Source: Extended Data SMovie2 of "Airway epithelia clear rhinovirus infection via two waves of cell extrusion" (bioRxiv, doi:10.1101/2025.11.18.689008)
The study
The authors infect confluent monolayers of a human bronchial epithelial cell line (16HBE14o-) with rhinovirus, and test how an epithelial sheet without immune cells responds, using live imaging, immunostaining and inhibitors.

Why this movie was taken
It is the infected, untreated condition in a set of three, alongside a mock-infected monolayer and an infected one given JTE-013, a blocker of the S1P2 receptor. Cells received rhinovirus RVA16 at a multiplicity of infection of 3 (1 h at room temperature, then washed and kept at 37 °C). Single panel, phase contrast, 20× objective; no fluorescent marker, so infected cells cannot be told apart from uninfected ones. The printed clock runs from 00:00 to 11:55 (hr:min), about 5 min per frame; how clock zero relates to the time of infection is not stated exactly. Scale bar 25 µm.

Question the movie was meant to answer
Do cells leave the monolayer (extrude) after rhinovirus infection, and if so how often and when over about 12 h?

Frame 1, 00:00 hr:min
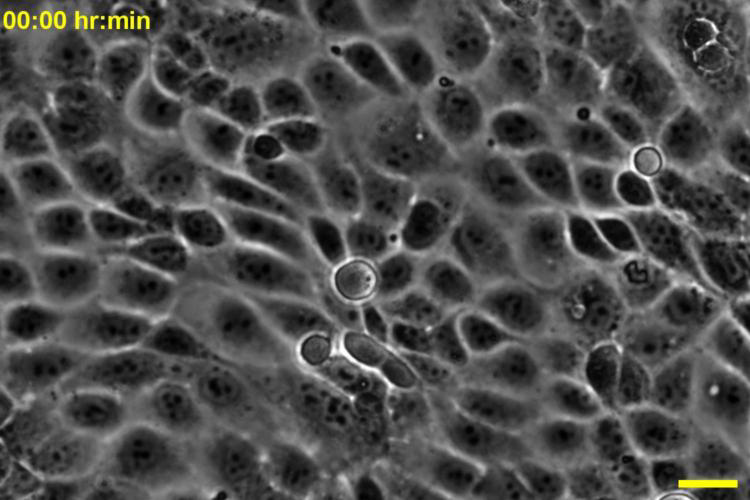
The 16HBE14o- cells form a closed bronchial epithelial sheet, each joined to its neighbours by junctions that keep the barrier sealed. In other epithelia, such a sheet removes crowded or dying cells by extrusion: the departing cell releases sphingosine-1-phosphate, S1P2 receptors on its neighbours activate Rho, and an actomyosin ring contracts to squeeze the cell out while the neighbours close beneath it. RVA16 enters through ICAM-1 and replicates in the cytoplasm, typically over several hours. The experiment asks whether infection alone, without immune cells, makes the sheet shed cells this way.

At clock zero the monolayer is essentially intact. Most cells lie flat and touch on all sides, with nuclei and nucleoli easily seen, and no gaps open between them. Packing is uneven, with broad, spread cells beside small, tightly squeezed ones, so local crowding could already bias where cells leave. A few cells are rounded and refractile, including a cluster near the centre with an elongated, pinched pair. These could be cells in mitosis, with the pair perhaps finishing division, or cells already extruded and resting on top; one frame cannot decide. They set the baseline against which new losses must be counted, and nothing yet shows which cells carry virus.

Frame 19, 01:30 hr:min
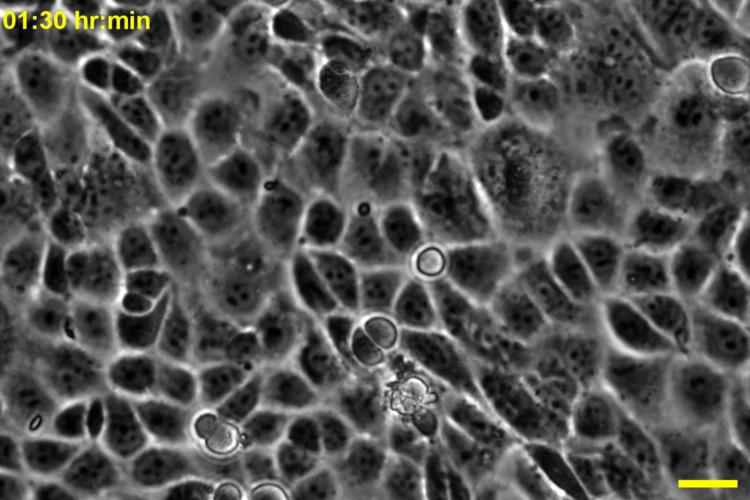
The monolayer starts losing cells, and they leave in two different ways. A vacuolated cell that had lain flat within the sheet contracts and, between about 01:00 and 01:15, breaks into a refractile mass of blebs. That fits apoptosis, with caspase-driven actomyosin contraction. Above it, two narrow neighbours round up together over about an hour and now stand bright-edged, without blebbing. Daughters leaving mitosis would flatten instead, so this is probably paired extrusion. No hole opens beneath either, suggesting that neighbours keep the sheet sealed.

The sheet is also flowing unevenly: cells on the side behind the flow travel farther than those ahead, compressing the tissue between them. In other epithelia such crowding triggers extrusion, so it could contribute here alongside virus, which cannot be seen.

One very broad, vacuolated cell begins with two round, bright-edged bodies inside its outline; their rims fade by about 00:45 and the cell stays flat. They may be engulfed cells being broken down, or large vacuoles closing.

The earlier elongated pair stays rounded for 90 min, favouring cells already shed over a finishing division. The large round cell beside it elongates at 00:30 and is two-lobed by 00:35. The lobes then become unequal without flattening, so failed division or death remains open.

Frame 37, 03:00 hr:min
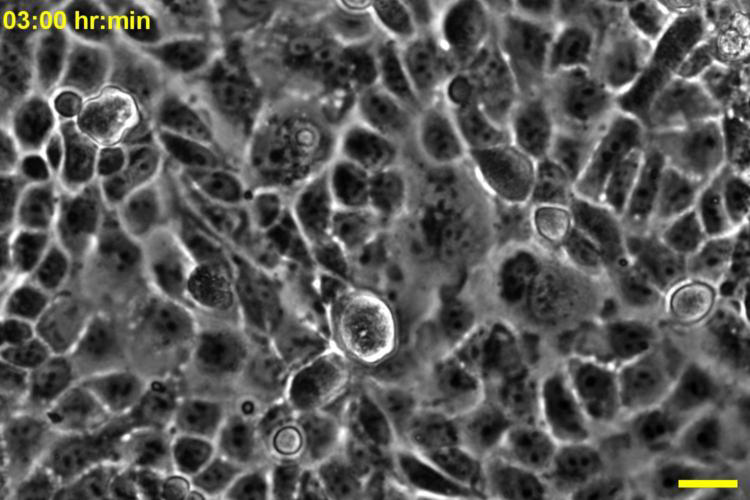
Cell rounding now includes one of the broadest cells in the sheet, the same vacuolated cell that earlier held two bright-edged bodies. This flat, granular cell keeps its spread shape until about 02:15, while the seam with its smaller neighbour brightens. It then pulls in its margins and by 02:45 stands as a smooth, refractile dome. It does not bleb, so it may be starting to extrude before any apoptotic break-up; mitotic rounding is equally possible, though I see no division. Adjacent spread cells border it without a gap, which fits neighbours closing in as it contracts, presumably by actomyosin. The neighbour rounds too and remains wedged in the sheet, its nucleus turning dense and uniform, so it may be entering mitosis and not leaving.

If such a spread cell is leaving, local crowding weakens as the sole cause. Infection or another stress could explain it, but virus is not visible.

Another rounded cell, carried in by the flow, becomes irregular and lobed by 03:00, probably dying. The earlier rounded pair stays rounded until the flow carries it to the field edge, further disfavouring division. Because tissue enters and leaves, visible rounded cells are not a cumulative count.

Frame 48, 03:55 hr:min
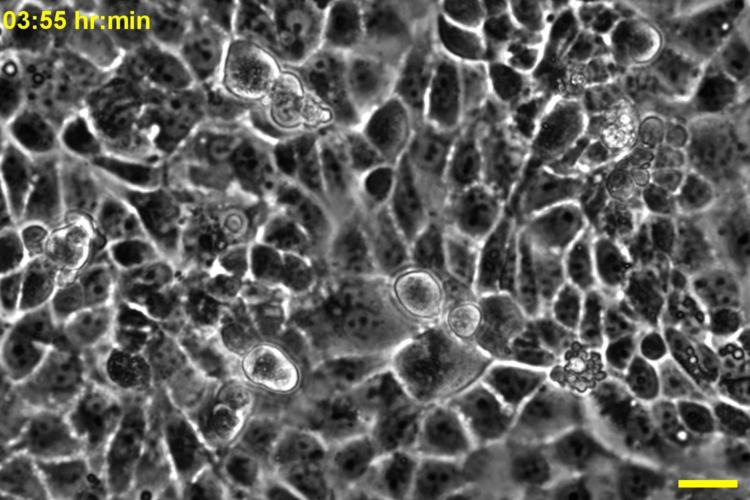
Rounding now ends in different ways, and part of it is division. The broad dome shows two dark masses by 03:30, bulges at its margin and, between 03:35 and 03:40, comes apart into two refractile lobes with smaller, dull round bodies beside them. By 03:55 the lobes have merged into one smooth, bright sphere. Apoptotic fragments would not normally rejoin, so this looks more like a failed or multipolar division of a very large cell, as seen in polyploid cells elsewhere [PMC6721694]; reversible blebbing of an extruding cell remains possible. Its rounded neighbour splits between 03:00 and 03:05 into two dark cells that settle into the sheet, so it was probably in mitosis.

One death is clear. A smooth, already rounded cell near the opposite side of the sheet fragments into a rosette of blebs between 03:35 and 03:45, the abruptness expected once caspases activate ROCK1 and cortical contraction.

Another very broad, apparently binucleate cell contracts from about 03:20. By 03:55 it is diamond-shaped, its corners still drawn out toward its neighbours, so its junctions probably hold under tension while actomyosin pulls it in. Beside it, a pear-shaped cell rounds next to an already rounded neighbour; signalling, shared infection or chance could explain the pairing.

No obvious hole opens at these sites.

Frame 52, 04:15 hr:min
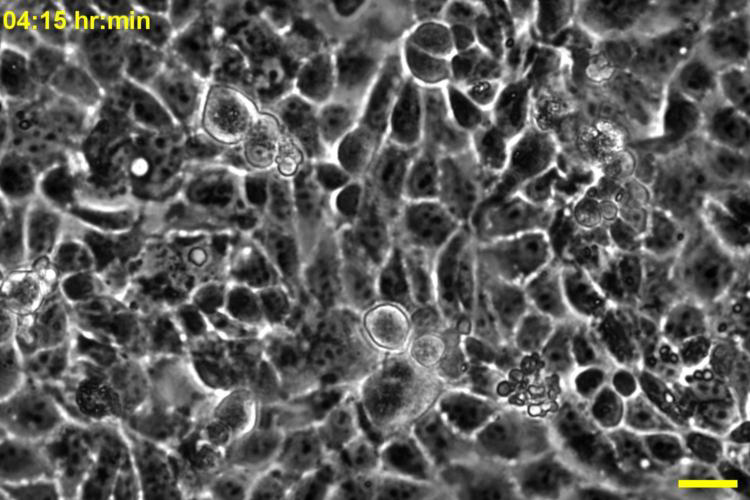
Rounded cells now lose refractility or break into lobes, and not all of this need be death. The bright, smooth sphere that re-formed from the broad dome dims between about 04:05 and 04:15, while other rounded cells stay bright. By 04:15 it keeps only a bright crescent on one side and its outline is lengthening over the sheet. Partial re-spreading fits that change in shape; a leaky membrane remains possible.

Near the granular dying mass, a domed cell finishes rounding by 04:05, then by 04:10 becomes a small, lobed refractile body, and a duller round body lies beside it by 04:15. Apoptotic blebbing could do this, but so could a division with blebbing daughters. The earlier rosette loosens into separate vesicles, as apoptotic bodies come apart.

The broad diamond-shaped cell contracts slowly: its corners shorten and its lower margin rounds, but it remains in the sheet, so its extrusion is not established.

A smooth, pale patch widens near the fading cell. It may be a neighbour's lamella spreading in or a small gap; phase contrast cannot settle whether the seal holds there.

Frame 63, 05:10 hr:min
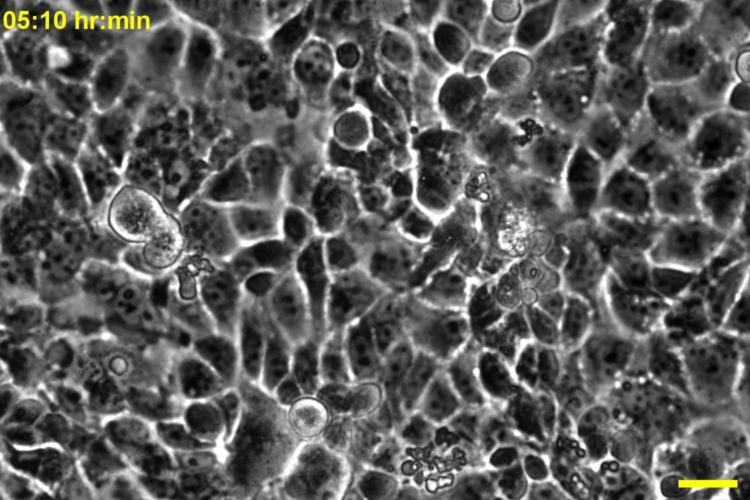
Two suspected deaths now turn out to be reversible rounding or division. The broad cell that had rounded, split into lobes and faded lies flat again by 04:45, granular and with an intact margin, so it has probably re-spread; it has not lysed and did not stay extruded. Near the granular mass, the lobed body is a smooth sphere by 04:20 and a dark cell seated in the sheet by 04:35, beside a second small dark cell. These are probably daughters whose blebs retracted.

Contraction now involves a second very broad cell next to the diamond-shaped one. From about 04:40 it pulls in its margins and becomes a thick, sharply outlined polygon, one corner still stretched to its neighbours, so adhesion probably resists actomyosin tension. The first becomes a compact dome by 05:10, nearly two hours after it began. Prolonged mitotic rounding or slow extrusion both fit.

The small rounded cell between them loses its bright rim between about 04:35 and 04:55 and becomes dull and angular, through re-spreading or membrane leakage. The bright round cell it touches stays intact.

The older rosette and the blebs beside the persistent rounded pair become dull and shrunken, probably ageing apoptotic bodies, with no visible clearance by epithelial neighbours.

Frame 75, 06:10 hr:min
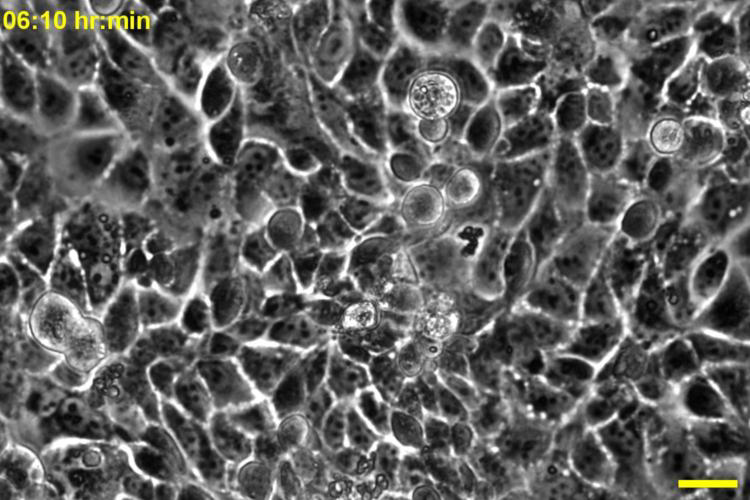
A very broad cell that had been contracting for nearly two hours now splits apart. Between 05:10 and 05:15 the former diamond-shaped cell goes from one dome to at least three separate round bodies, and a granular, lobed mass remains by 05:20. Multipolar division of a polyploid cell would give this sudden, roughly even split; apoptotic fragmentation is the alternative, and the pieces leave the field before their fate is clear. The second broad cell drifts out still contracted.

The sheet keeps flowing by roughly 50 µm an hour. Two neighbours, one still dark and embedded at 05:10 and the other partly rounded, become adjoining bright-edged domes by 06:10. Neither has yet divided or blebbed, so mitosis and paired extrusion both remain open. A separate cell farther right rounds from about 05:50, away from other round cells.

Beside the granular dying mass, a dark, elongated cell contracts between 05:20 and 05:30 into a refractile, blebbing body, probably apoptosis starting inside the sheet. Around 05:50, elongated neighbours there show stretched, striated edges. They may be crawling or being pulled toward the lost cells, but sealing cannot be seen.

Near the persistent rounded pair, another broad cell develops a thick, bright margin from about 05:30, consistent with contraction. The bright round cell between the former broad cells dims by 06:10. The large granular round cell above the new domes entered already rounded.

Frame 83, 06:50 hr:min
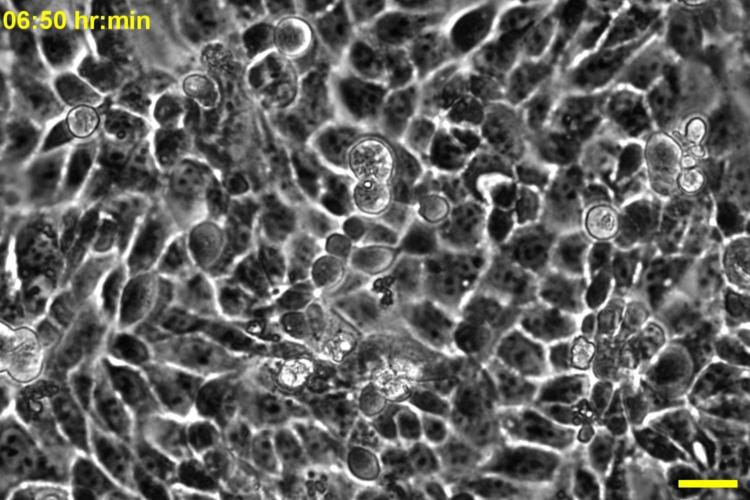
Much of the rounding now turns out to be cell division. The larger of the two adjoining domes pinches into two lobes between 06:10 and 06:15 and separates into smaller, less refractile round cells, as expected of cytokinesis. A dark oval cell next to it stretches and is two small bodies by 06:20. The isolated cell farther right, round since about 05:50, narrows at 06:30 and is two small round cells by 06:35. The dark oval neighbour of the large granular cell rounds by 06:25, elongates at 06:45 and by 06:50 has split into a small sphere and a flatter partner. The dome's companion becomes lobed around 06:30 and by 06:45 is a bright-edged spindle beside a new dark cell, so it probably divided too, with some blebbing.

The time these cells spend round, about 20 to 40 minutes, fits mitosis, and none needs extrusion to explain it. The sheet is therefore making cells while it loses them.

The large granular cell shrinks as its attached lobe enlarges and becomes granular; that could be herniation or a second departing cell.

Farther right, elongated cells converge by 06:45 into a rosette around a granular centre beside fresh refractile debris. This arrangement fits neighbours drawing together around a dying or extruded cell, although crawling and purse-string contraction cannot be distinguished.

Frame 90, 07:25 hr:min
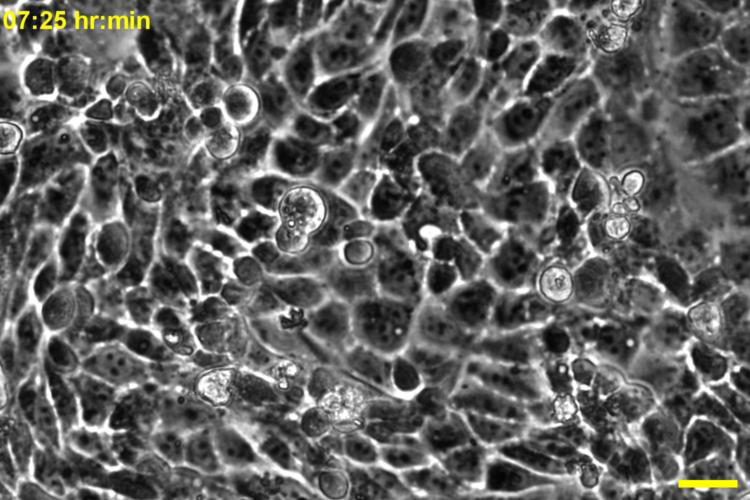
Rounding, division and death are mixed within one cluster. Beside the smooth bright dome upstream of the granular debris, a vacuolated, pale neighbour draws in and is a refractile dome by about 07:05. At the same time the dark cell between them separates into two small dark cells, one left wedged against both domes, so some of the crowding there is made by division. Touching cells therefore round together, but adjacency alone does not show S1P-type signalling; shared infection, crowding and synchronous mitosis all remain possible.

Across the sheet, the dull dome beside a long-rounded bright cell was already rounded by 06:10 and does not change much, so it adds no new case of spread.

Another large granular dome, already rounded when it entered, shrinks after 07:15 into a compact, bright body, losing much of its volume within about ten minutes. Apoptotic shrinkage is likely.

The granular cell's attached lobe shrinks again while its main body stays large, making herniation likelier than a second departing cell. The two daughters of the earlier dome dull and merge back into the sheet, supporting division.

The rosette loosens, leaving debris and a smooth, curved margin, perhaps a neighbour's lamella covering the site; phase contrast cannot show whether it is sealed.

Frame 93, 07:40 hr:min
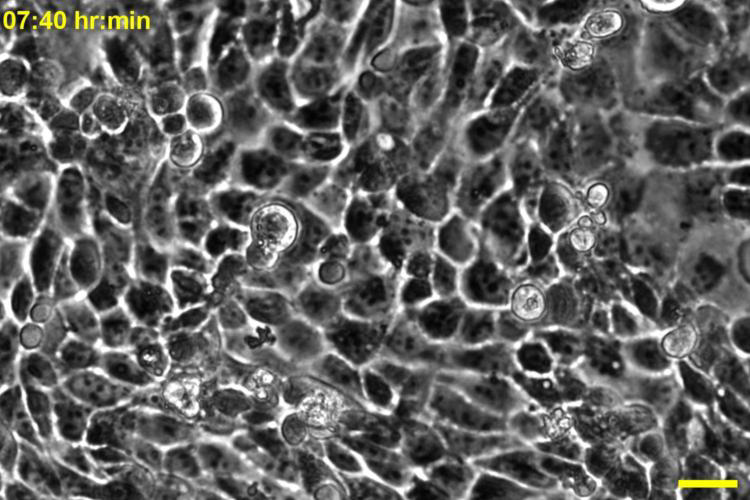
Cell division continues to account for much of the rounding. Two dull, dark-rounded cells, one near the downstream edge and one in the upper middle of the sheet, each give way to a pair of smaller touching round bodies between 07:30 and 07:35. The quick, roughly equal split without blebbing fits cytokinesis, so the sheet still proliferates while losing cells, and dull domes should not be scored as extrusions on shape alone.

Contact-linked rounding also continues. A third dome forms by 07:35 against the smooth bright one and its companion, around the small, dark cell wedged between them. None of the three has divided or blebbed, so probable extrusion remains open.

Below the large granular cell, a small round cell elongates by 07:35 and becomes irregular and beaded by 07:40, possibly early apoptosis, though a division is not excluded. The compact, bright body that shrank from a granular dome stays smooth and whole, so its death is not yet shown. The dull dome beside the long-rounded bright cell loses definition and may be flattening.

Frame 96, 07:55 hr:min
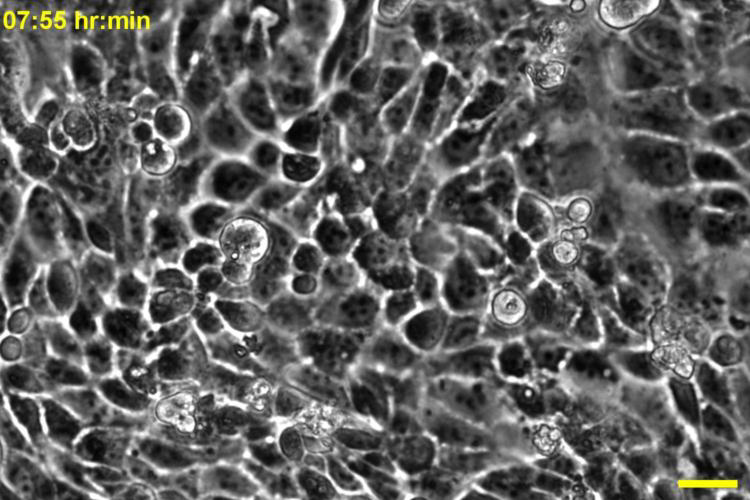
Cells that had already rounded now break down at three separate sites within about 10 minutes, so death, more than new rounding, dominates this interval. Near the upstream edge, the compact body that had shrunk from a granular dome is smooth at 07:40, an irregular mass of blebs by 07:45 and lobes and vesicles by 07:55. Shrinkage first and blebbing about 20 minutes later is the apoptotic order. Beside an already fragmented body, a refractile oval cell stays smooth until 07:45, then becomes loose granular debris by 07:50.

The third dome of the contact-linked group collapses between 07:45 and 07:50, leaving small vesicles and a pale blister. It had been rounded for only about 15 minutes and did not divide cleanly, which favours death over mitosis; apoptosis and lysis remain possible. Its two companions persist, so adjacency does not make them die together.

The large granular cell stays whole without blebbing. The upper daughter pair flattens and darkens into the sheet, supporting division there.

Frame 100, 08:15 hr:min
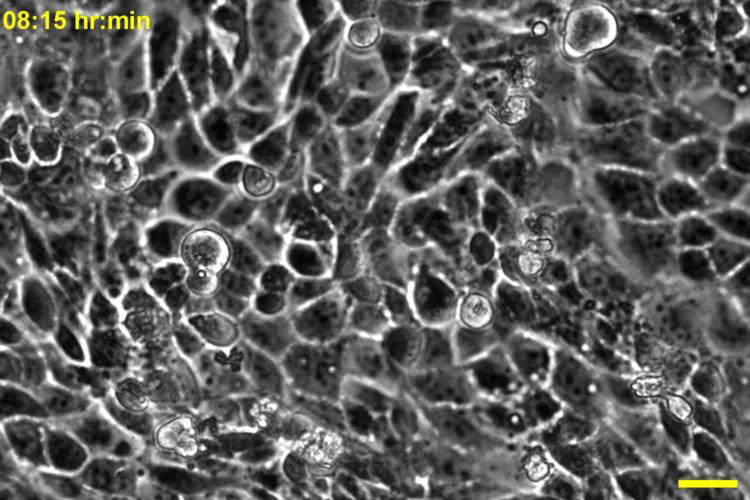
Cell death continues alongside fresh rounding. Near the crowded downstream side, an embedded oval cell swells into a coarse, granular dome by 08:00 and becomes mottled with pale lobes inside a still rounded outline by 08:15, with small dark neighbours packed around it. This may be death beginning inside the sheet, and no hole is visible. Its teardrop-shaped neighbour becomes a sharper, thicker oval, perhaps starting to round. Beside older blebs, a small refractile sphere abruptly goes dull by 08:00 and leaves collapsed vesicles, as expected when a membrane leaks.

In the middle of the sheet, a dark cell that is wedged flat against its neighbours at 07:50 steadily rises into a granular dome, nearly complete by 08:15. Mitosis or extrusion remains possible, since dull domes here have divided.

The large granular cell keeps a bright rim and is intact. The surviving contact-linked pair persists, although bright inclusions appear in its lower member, which may be starting to fail.

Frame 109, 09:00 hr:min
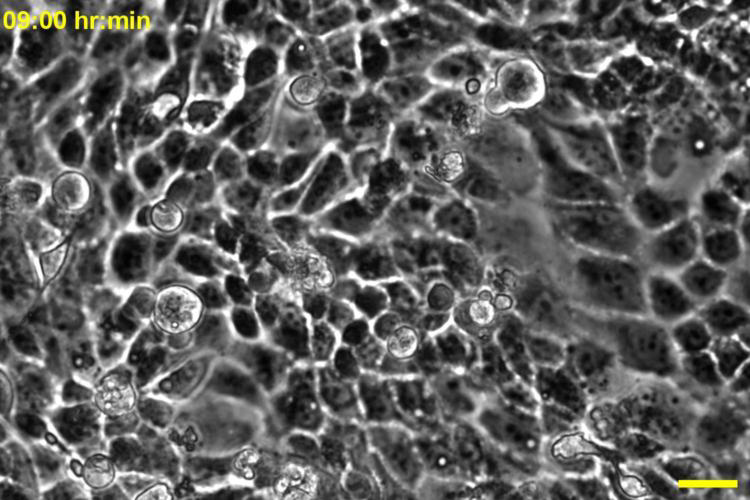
One cell now leaves the sheet whole and alone. The dark, wedged cell in the middle rounds off fully by about 08:30 and is still a single bright sphere at 09:00, neither dividing nor blebbing, so extrusion is now more likely than mitosis. The dark neighbour pressed against it domes by 08:30 and is small round daughters by 08:40 that darken into the sheet, a probable division beside an extrusion site.

Death also continues. Beside the dark granular cells in the middle, a narrow, pale cell thickens at 08:20 and becomes a mass of blebs by 08:30, without first forming a lasting smooth dome. This fits rapid apoptotic contraction; small cells crowd around the remnant without a visible hole.

Other outcomes diverge. The lower member of the contact-linked pair collapses by 08:40 into an angular, drawn-out body while its partner stays round, so contact does not synchronise their fates. The large bright upstream dome gains a pale lobe by 09:00, perhaps membrane herniation. On the downstream side, an embedded cell contracts from about 08:45, its bright margins widening, a possible early extrusion.

The mottled granular cell is now a rounded, sharply bounded dome, while its teardrop neighbour flattens. Broad, pale cells beside the compact central tissue suggest spreading and crowding coexist.

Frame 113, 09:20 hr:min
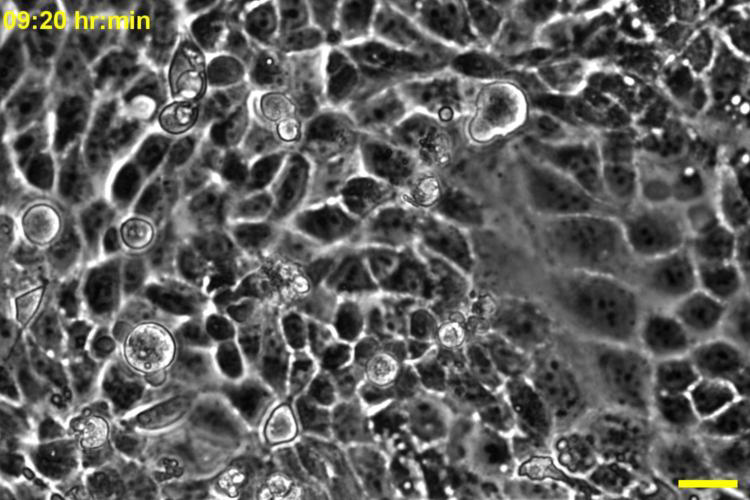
Cells are leaving quickly again, both as a touching pair and alone. On the downstream side, the embedded cell whose margins had been widening and its neighbour pull free between 09:05 and 09:15, becoming sharply outlined bodies with pale, round inclusions. This supports early extrusion for the first, and the inclusions are probably vacuoles, though an engulfed cell or shrunken cytoplasm is possible. In the lower middle, an isolated dark polygon contracts between 09:10 and 09:20 into a refractile teardrop, still drawn out at one corner as if tethered by residual adhesion. It touches no rounded cell, so contact spread cannot explain every departure. Beside an older dome, a flat flap also rounds into a small bright body, either a neighbour or a bleb.

The granular dome that had stayed whole at 09:00 now shrinks and blebs, probably dying, while its flattened neighbour sharpens into a spindle again. The large upstream dome's lobe broadens into a kidney shape without pinching off, so division is not shown.

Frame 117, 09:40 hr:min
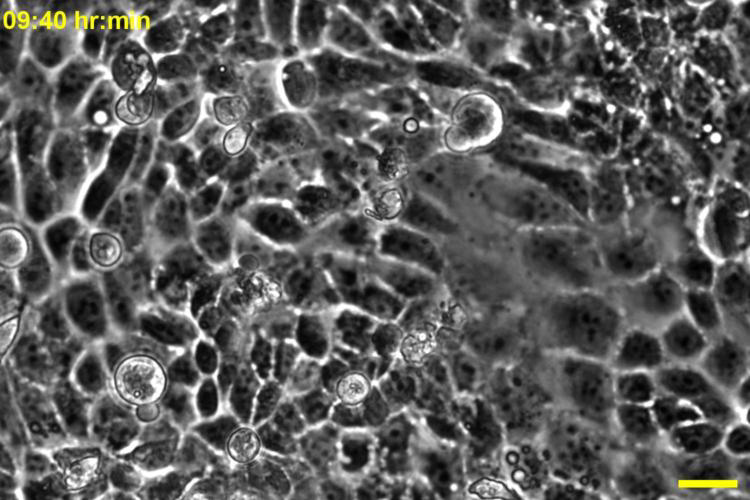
The isolated cell in the lower middle now completes the clearest single-cell extrusion so far. Its tethered corner lets go by 09:25, it becomes a sphere by 09:30 and is smaller and granular by 09:40, with narrow neighbours pointing at it like spokes. That radial pattern fits neighbours drawing together beneath a departing cell, probably by actomyosin contraction, though the base is not visible. No division or touching rounded cell is involved.

Beside older debris, a bright sphere stays smooth until 09:25, becomes lobed by 09:30 and sheds loose blebs by 09:40, probably apoptotic-type blebbing. Next to the vacuolated pair on the downstream side, a bright body condenses to a small, dense sphere, probably an apoptotic remnant. The pair's upper member dulls and broadens, so its extrusion is less certain than I suggested.

The small body beside the older dome grows into a tapered teardrop, favouring a tethered neighbour over a bleb. The large dome's cleft deepens without separation. Near the top, a dark cell is lifting along one bright margin, possibly early rounding.

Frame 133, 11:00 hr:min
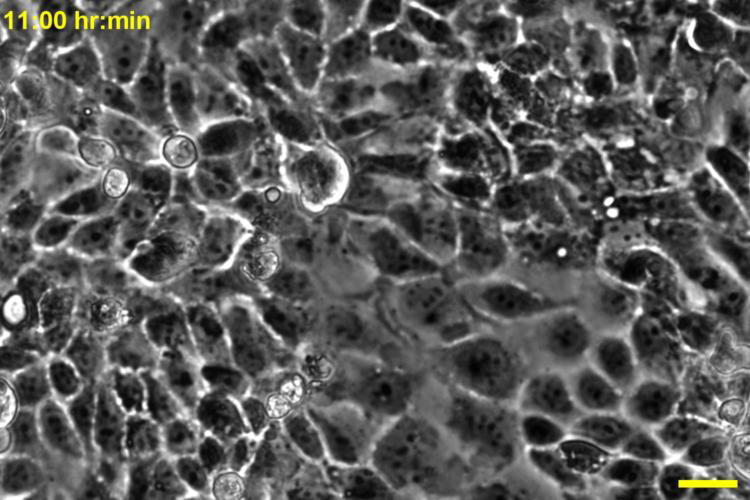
The monolayer keeps shedding cells singly. The dark cell near the top that was lifting at 09:40 becomes a smooth sphere by 09:55 and stays so until 11:00, neither dividing nor blebbing. Elongated neighbours point toward it, so this is probably another extrusion, with the cells around it converging beneath by contraction or crawling. The teardrop beside the older dome also rounds up and stays separate, favouring a departing neighbour over a bleb.

Rounded cells also survive distortion. The lobed body beside older debris has a smooth outline again by about 09:50, with shed vesicles next to it, so most of that cell outlasted its blebbing. The large dome does not divide: its cleft, which I had seen deepening, shallows after about 10:20 and its lobe rejoins the main body, fitting reversible herniation.

On the downstream side, a dark granular cell gains an intensely refractile, shape-changing body by 09:55, possibly a dying cell or one being engulfed. To its right, two overlapping cells thicken into a bright-edged, tented mound by 11:00, perhaps early extrusion of one. Among the small cells on the upstream side, another turns dark and granular, then sharply outlined, probably dying in place.

No obvious hole opens at these sites, though phase contrast cannot test the seal.

